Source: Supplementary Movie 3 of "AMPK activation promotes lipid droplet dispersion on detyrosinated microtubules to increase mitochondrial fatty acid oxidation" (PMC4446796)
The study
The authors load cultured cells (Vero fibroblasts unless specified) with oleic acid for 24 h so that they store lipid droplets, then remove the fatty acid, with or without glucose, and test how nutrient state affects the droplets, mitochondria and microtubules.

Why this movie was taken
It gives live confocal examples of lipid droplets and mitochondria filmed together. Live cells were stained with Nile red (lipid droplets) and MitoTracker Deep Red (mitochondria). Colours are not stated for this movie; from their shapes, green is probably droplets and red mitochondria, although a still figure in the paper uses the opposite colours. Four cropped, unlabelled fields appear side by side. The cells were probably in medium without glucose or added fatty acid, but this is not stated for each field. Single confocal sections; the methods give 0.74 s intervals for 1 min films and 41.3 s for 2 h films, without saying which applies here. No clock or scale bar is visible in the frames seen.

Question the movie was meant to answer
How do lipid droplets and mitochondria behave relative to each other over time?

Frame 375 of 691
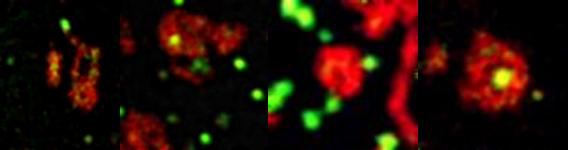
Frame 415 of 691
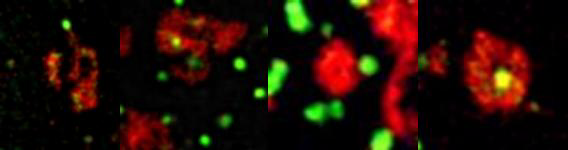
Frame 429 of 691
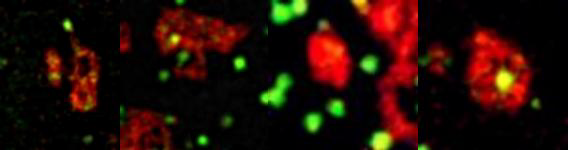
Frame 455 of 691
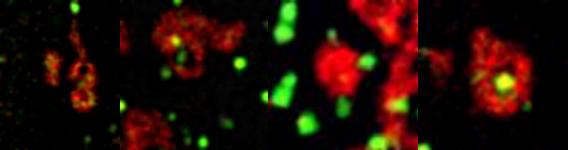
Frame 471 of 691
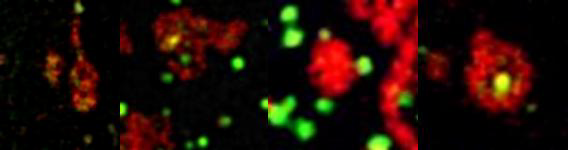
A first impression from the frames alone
A moving droplet appears to lead and steer a thin mitochondrial thread. Seen: the droplet sits at the ring's upper end until about 347, then moves outward, and a MitoTracker-positive thread extends toward it. The thread lengthens by 455, hooks by 493-505 after the droplet swings sideways, straightens by 543 after it swings back, arches over by 651-659 and extends again by 691. Repeated reorientation with the droplet is hard to explain by chance proximity. Inference: a tether on the droplet may pull out mitochondrial membrane, so a droplet could shape the network. Known: kinesin KIF5B alone can drive thin mitochondrial tubules (PMC7478960), so thread and droplet could instead share one moving microtubule. Gaps between tip and droplet recur, and the ring grew a short horn without a droplet around 355-375, which weakens the tether reading.

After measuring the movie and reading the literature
Lipid droplet pulls a thread from a mitochondrion
In one starved cell, a moving fat droplet and the outer end of a thin thread from a ring-shaped mitochondrion travel together through several turns, an event the source paper already shows, tracks and describes as a droplet pulling a mitochondrion.

What cannot be tested comes first. These frames carry no label for microtubules, tether or outer membrane, and no cut, so attachment and force are inferred. Whether the droplet leads in time also failed to resolve. Everything below rests on one thread in one of four fields.

A ring-shaped mitochondrion carries a lipid droplet at its upper end. From about frame 349 the droplet leaves, and a thin MitoTracker-positive thread appears between the two. The droplet then goes up, right, back and far left, while the thread lengthens, hooks, straightens and arches. The first reader described the pixels correctly.

The droplet was tracked without loss. Thread tip and droplet correlate at 0.98 in x and 0.91 in y, and their velocities at 0.86 and 0.73. No circular shift of the track reaches these values. The tip measure is noisy and may be drawn to the droplet, so I also measured the thread in fixed bands. The outermost band follows the droplet (r 0.68, shift maximum 0.41). The next band is marginal, and bands at the base do not follow at all. So the outer thread is redirected, not the whole thread.

Other results weaken the reading. The best lags are shorter than the averaging window, so 'leads' holds only in space. The mitochondrial edge is within 7 px of the droplet centre in 79% or 65% of frames depending on segmentation, and time-shifted positions can reach 63%, so closeness alone proves little. Gaps grow at the end. A short horn formed on the same ring without a visible droplet at its tip.

The best explanation is that a motor-driven droplet attached to the mitochondrion draws out and drags a tubule. Mitochondrial motors on a shared track are a serious rival, since KIF5B makes such tubules, and motors or hitchhiked organelles are reported to cause tubulation.

The result is not new. The paper says some droplets stretch and sometimes break mitochondria, cites this movie and infers a mechanical force. Supplementary Fig. 3a shows this same field with the droplet track drawn through the swing and the final arched thread, and its legend calls it an example of droplets pulling mitochondria, in COS-1 cells without glucose. Main Figs 2-4 show distribution and contacts, not pulling. Three other movies contain no mitochondria. What is left is a correlation from one example and a caution about timing, hence the low score.

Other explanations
1) Mitochondrial motors extend the tubule and the droplet shares its track or rides at its end (about 30%). For: KIF5B drives thin mitochondrial tubules on microtubules (PMC7478960); droplet-free horn; late gaps; no time lead. Against: it needs tip and droplet to share path and timing through several turns. 2) A third, unlabelled organelle holds both (about 8%). For: hitchhiked organelles can cause tubulation, as stated in PMC10998583. Against: nothing in the pixels shows one. 3) Chance proximity or dye bleed-through (about 2%). For: the droplet is also bright in red. Against: the thread reaches far from the droplet and is visible by eye; shift controls. 4) Drift: rejected; the body centre moves about 3 px while the droplet crosses about 90 px, though that centre was measured in a fixed window.

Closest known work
Nearest: PMC4446796, the source (opened: passages, legends, figures). Same event, same field, same reading; it lacks the tip-droplet correlation and the outer-versus-base comparison. PMC10998583 (opened, passages): tensile force draws tail-like tubules from mitochondria, leading to fission; force is optogenetic, not from a droplet. PMC7478960 (opened, passages): KIF5B-driven mitochondrial tubules; no droplet at the tip in the passages read. PMC9527339 and PMC8067576 (opened, passages): reviews citing the source for droplet motion; no pulled threads in the passages read. PMC10582609 (opened, passages): droplet hopping and contacts in starvation; no pulled tubules in the passages read. Left as new: only numbers for one thread.

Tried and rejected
Single-frame tip segmentation broke up with noise (median gap 11 px) and was replaced by 5-frame averaging. Lead/lag: no claim; lags fall below the averaging window and some sub-window values are spurious. Whole-thread steering rejected: base bands do not follow (r 0.18; 0.26 and -0.38). A shorter outer-band test over 363-650 gave r 0.86 against a shift maximum of 0.70, but only 71 frames had enough signal. Proximity as proof of contact rejected: shifted positions reach 63% against 65%. Droplet-to-body distance against extent gave r 0.79, but extent before departure is already about 67 px, so small changes are not interpretable. Circular-shift controls are limited because the tracks are smooth. Breaking of this thread is not claimed: an apparent break at 485 heals within a few frames. Second field: not tracked.

